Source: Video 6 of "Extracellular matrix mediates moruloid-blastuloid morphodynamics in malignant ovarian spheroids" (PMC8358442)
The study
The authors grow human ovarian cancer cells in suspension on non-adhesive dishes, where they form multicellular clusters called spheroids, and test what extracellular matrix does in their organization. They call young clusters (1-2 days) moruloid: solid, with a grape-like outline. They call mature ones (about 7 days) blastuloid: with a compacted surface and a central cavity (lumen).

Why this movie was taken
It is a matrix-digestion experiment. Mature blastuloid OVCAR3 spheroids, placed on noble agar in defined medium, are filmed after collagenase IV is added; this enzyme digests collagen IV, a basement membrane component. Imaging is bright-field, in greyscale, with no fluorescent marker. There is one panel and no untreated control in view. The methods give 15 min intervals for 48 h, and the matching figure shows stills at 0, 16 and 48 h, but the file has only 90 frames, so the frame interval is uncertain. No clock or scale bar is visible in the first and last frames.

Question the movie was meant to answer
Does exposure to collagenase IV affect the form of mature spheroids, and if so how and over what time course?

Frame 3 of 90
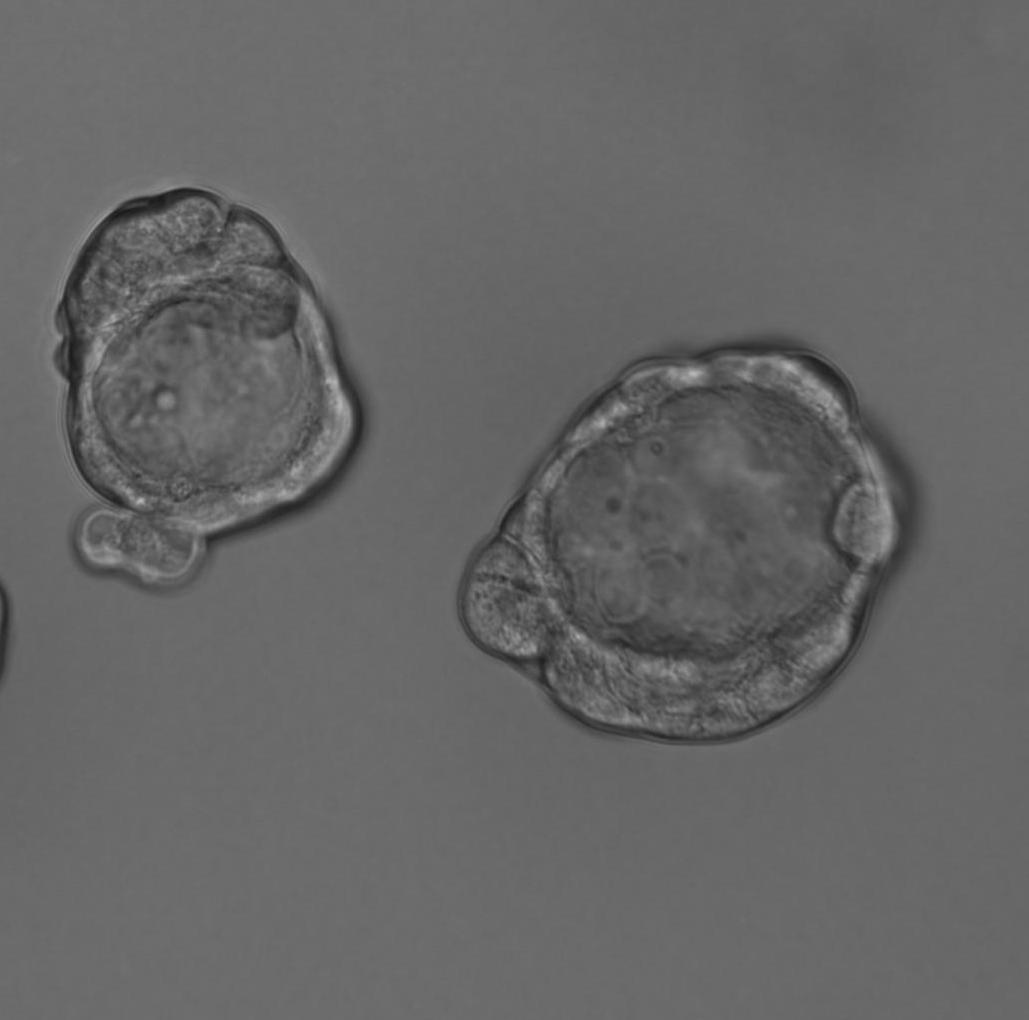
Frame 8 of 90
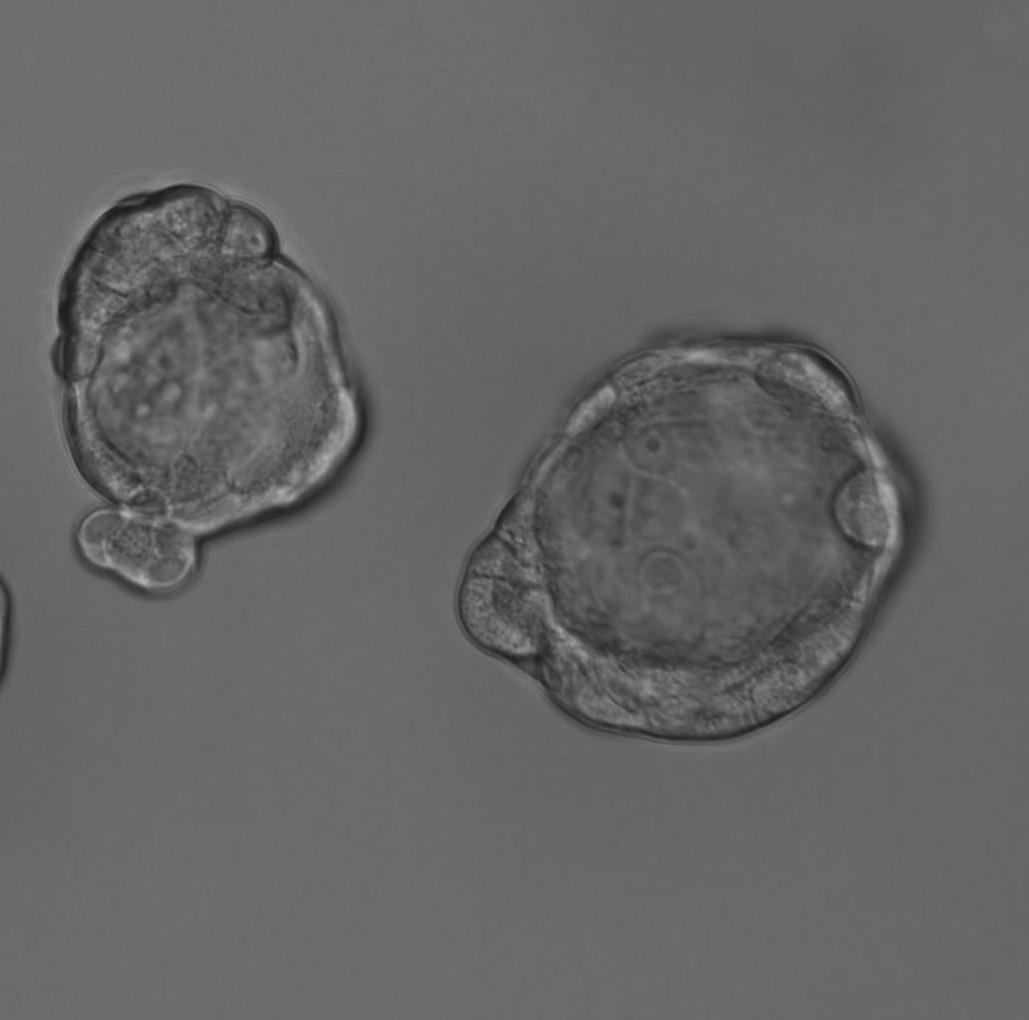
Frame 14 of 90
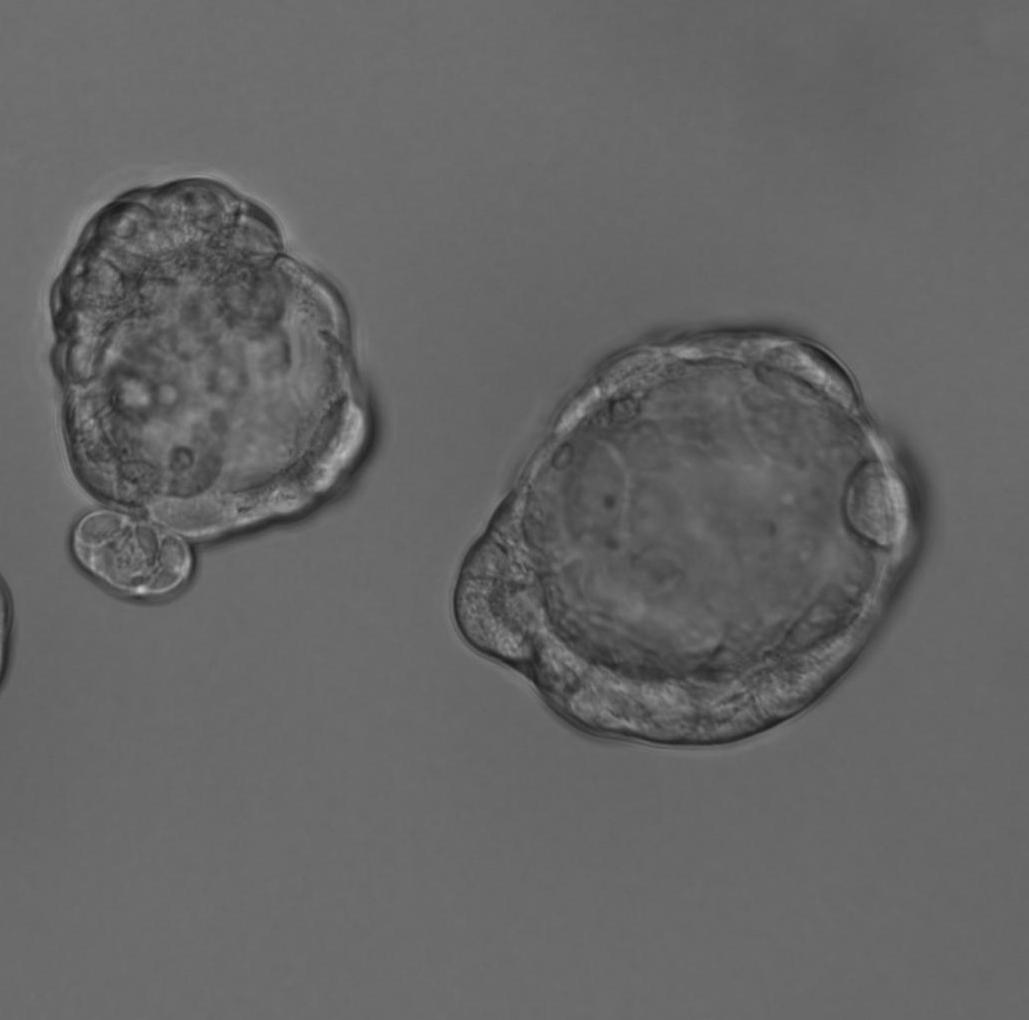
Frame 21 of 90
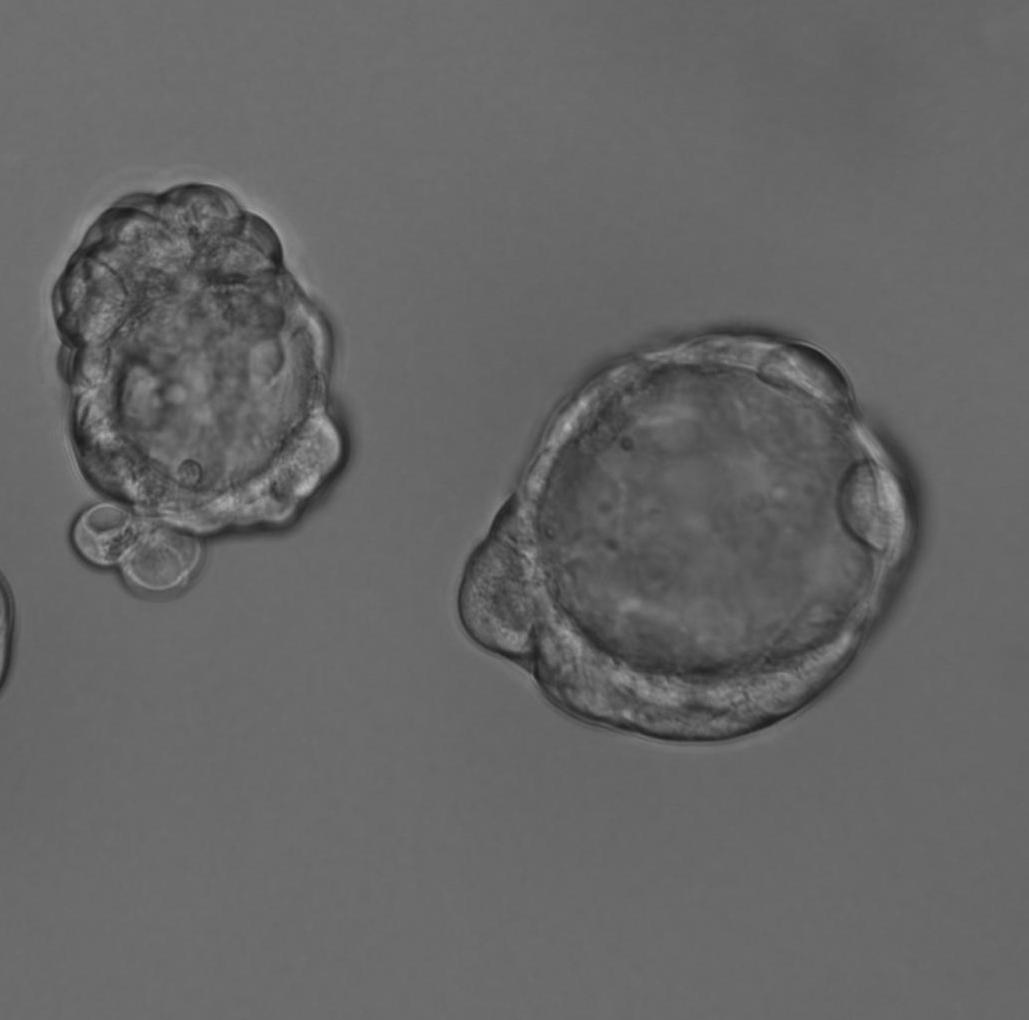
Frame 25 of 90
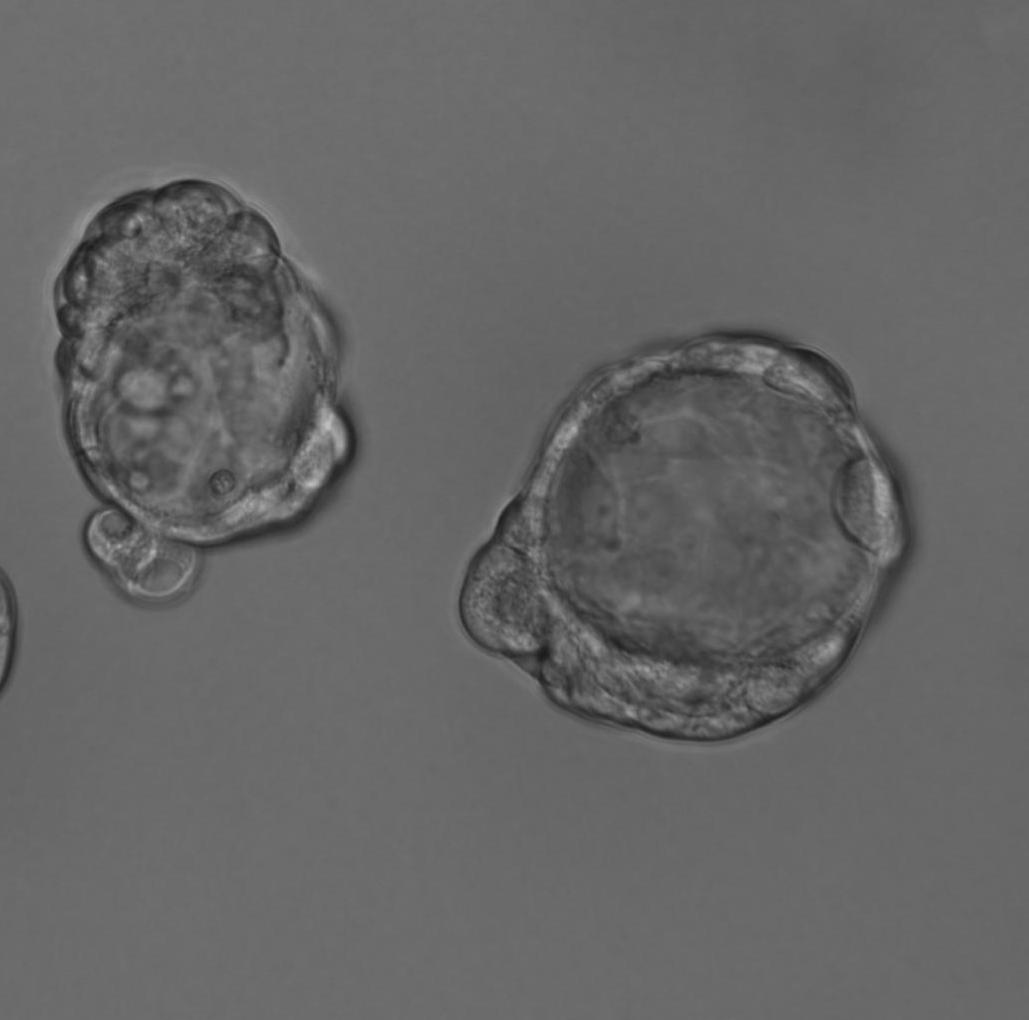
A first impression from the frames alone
The mound becomes scalloped while the shell is still inflating. Seen: mound cells go from a mostly smooth contour to separate rounded bulges over frames 8-18, while the lumen stays open and the outline keeps growing (earlier notes). The thin wall of the same shell stays smooth. Inference: recoil after fluid loss cannot explain rounding under rising or steady inflation, so the surface loosens by a process separate from lumen loss. Weaker basal restraint after collagen IV digestion would fit. Loss of surface compaction and loss of the cavity may therefore be two separable effects, with the first coming earlier. A thicker region that carries less tension per cell, or ordinary rearrangement, is the main alternative.

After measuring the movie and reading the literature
Cells bulge before the treated sphere collapses
In one of two hollow cancer-cell spheres filmed with a matrix-digesting enzyme, cells on the thick cap began to bulge apart while the sphere was still swelling, but the film has no untreated sphere to show that the enzyme caused it.

Hollow OVCAR3 spheroids carry a smooth surface under a matrix coat, and a cavity whose volume fluctuates. The first reader saw cells in the thick mound of a collagenase-treated spheroid bulge while it swelled, and inferred that the surface loosens separately from cavity loss.

First, what is missing. No untreated spheroid is in this movie, nothing labels the matrix, and my attempt to measure untreated outlines in Video 4 failed because neighbours touch. Cause is therefore untested, and the swelling case is 1 of 2 treated spheroids.

What is seen holds for that spheroid. The mound is smooth in frame 1 and bulged by frames 10-14, with the lumen open. Area goes from 97.7k to 111k pixels by frame 20 and 114k by frame 40, with a drop between, before collapse at 43. On the dome away from an early notch, outline deficit is 0.66 pixels at frame 1, 0.68 over frames 2-7, 1.04 over 8-14 and 1.35 over 15-20, against 2.19 after collapse. Focus slipped after frame 1 and returned over 7-15, but the early value is the same in sharp and blurred frames, so focus alone does not explain the rise.

Several measurements cut the other way. I chose that arc after seeing that the whole mound shows little rise after frame 2 (0.97, 0.94, then 1.07). Roughness steps up at each abrupt volume loss and eases on refilling. In the washout movie, filling smooths the surface (rho -0.83). The second treated spheroid scalloped while slowly shrinking. Volume thus strongly affects scallop depth; what remains is a rougher baseline at a larger size.

The likeliest reading is that a thinned coat no longer flattens cells in the thick region while the layer still holds fluid. This is inferred. One weakened coat could produce both effects in this order, so two separable processes are not shown. Ordinary rearrangement is the main rival; one untreated cap stayed roughly smooth by eye. Cell death is unlikely, since Fig S16 shows viable treated spheroids.

The paper reports loss of lumen and of compaction together, and Fig 4G at 16 h already pictures a scalloped mound beside an open lumen, without comment on order or swelling. It states that the coat masks furrows, so their unmasking is expected. Later papers describe cells pressed between lumen and coat and weaker junctions after collagenase. What is left is an ordering detail in one spheroid. Scoring mound curvature with labelled collagen IV in many treated and untreated spheroids would decide it.

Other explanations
1. Ordinary rearrangement or response to transfer onto agar in defined medium (0.25). For: no untreated spheroid in this movie; untreated OVCAR3 and G1M2 blastuloids change outline as they fluctuate (Fig 2H). Against: 1 V4 cap stays roughly smooth by eye over 288 frames.
2. Focus or tilt only (0.1). For: focus drifts over frames 7-15 and the mound's inner edge is lost then. Against: dome deficit is 0.66 sharp and 0.68 blurred before, 1.35 sharp afterwards, and persists at steady focus.
3. Recoil from fluid loss (0.1). For: largest steps coincide with volume loss; V7. Against: rougher at 111-114k px than at 97.7k px. Deflation between frames cannot be excluded.
4. Weaker cell junctions after collagenase. For: weaker E-cadherin staining in PMC11949850. Not separable here; overlaps the main explanation.
5. Cell death blebs: unlikely; Fig S16 shows calcein-positive, round cells after treatment with few propidium-positive cells, though not in this movie.

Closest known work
Nearest: PMC8358442 (source, opened): same cells, enzyme and movie; loss of compaction and of lumen reported together, and Fig 4G pictures the intermediate. Left as new: only that, in 1 of 2 spheroids, bulging began during swelling.
PMC12590526 (opened, passages): untreated OVCAR-3 blastuloids collapse and refill by fluid exchange; cells are pressed flat between lumen and coat when expanded, columnar when collapsed. Same volume-shape coupling; in the passages read, no bulging during inflation after collagenase. Its Fig S4 was not seen.
PMC11949850 (opened, passages): collagenase IV removes the coat, 75-90% lose the lumen, spheroids soften, E-cadherin weakens. End points, no order.
PMC10335704 (abstract opening only): a basement membrane constrains tissue in Drosophila follicles.

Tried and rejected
The dynamic-programming rim trace jumped at the thin wall and satellite and showed no early rise. V4 polar traces followed neighbours or background. V4 masks of 4 spheroids were cut by the window or merged with neighbours; their correlations conflict (area-deficit rho 0.57, -0.64, 0.65, -0.45) and are not used either way, though two point against 'larger means smoother'. The V7 left-side trace had spikes (33), replaced by a mask measure (37). Whole-spheroid solidity in the main movie was dominated by the attached cluster (8). Abrupt shrinkage at 20-21 (both spheroids) is not a repeated frame (28); an imaging pause or disturbance is possible. V3 and V5 were viewed only as overviews (10, 12).

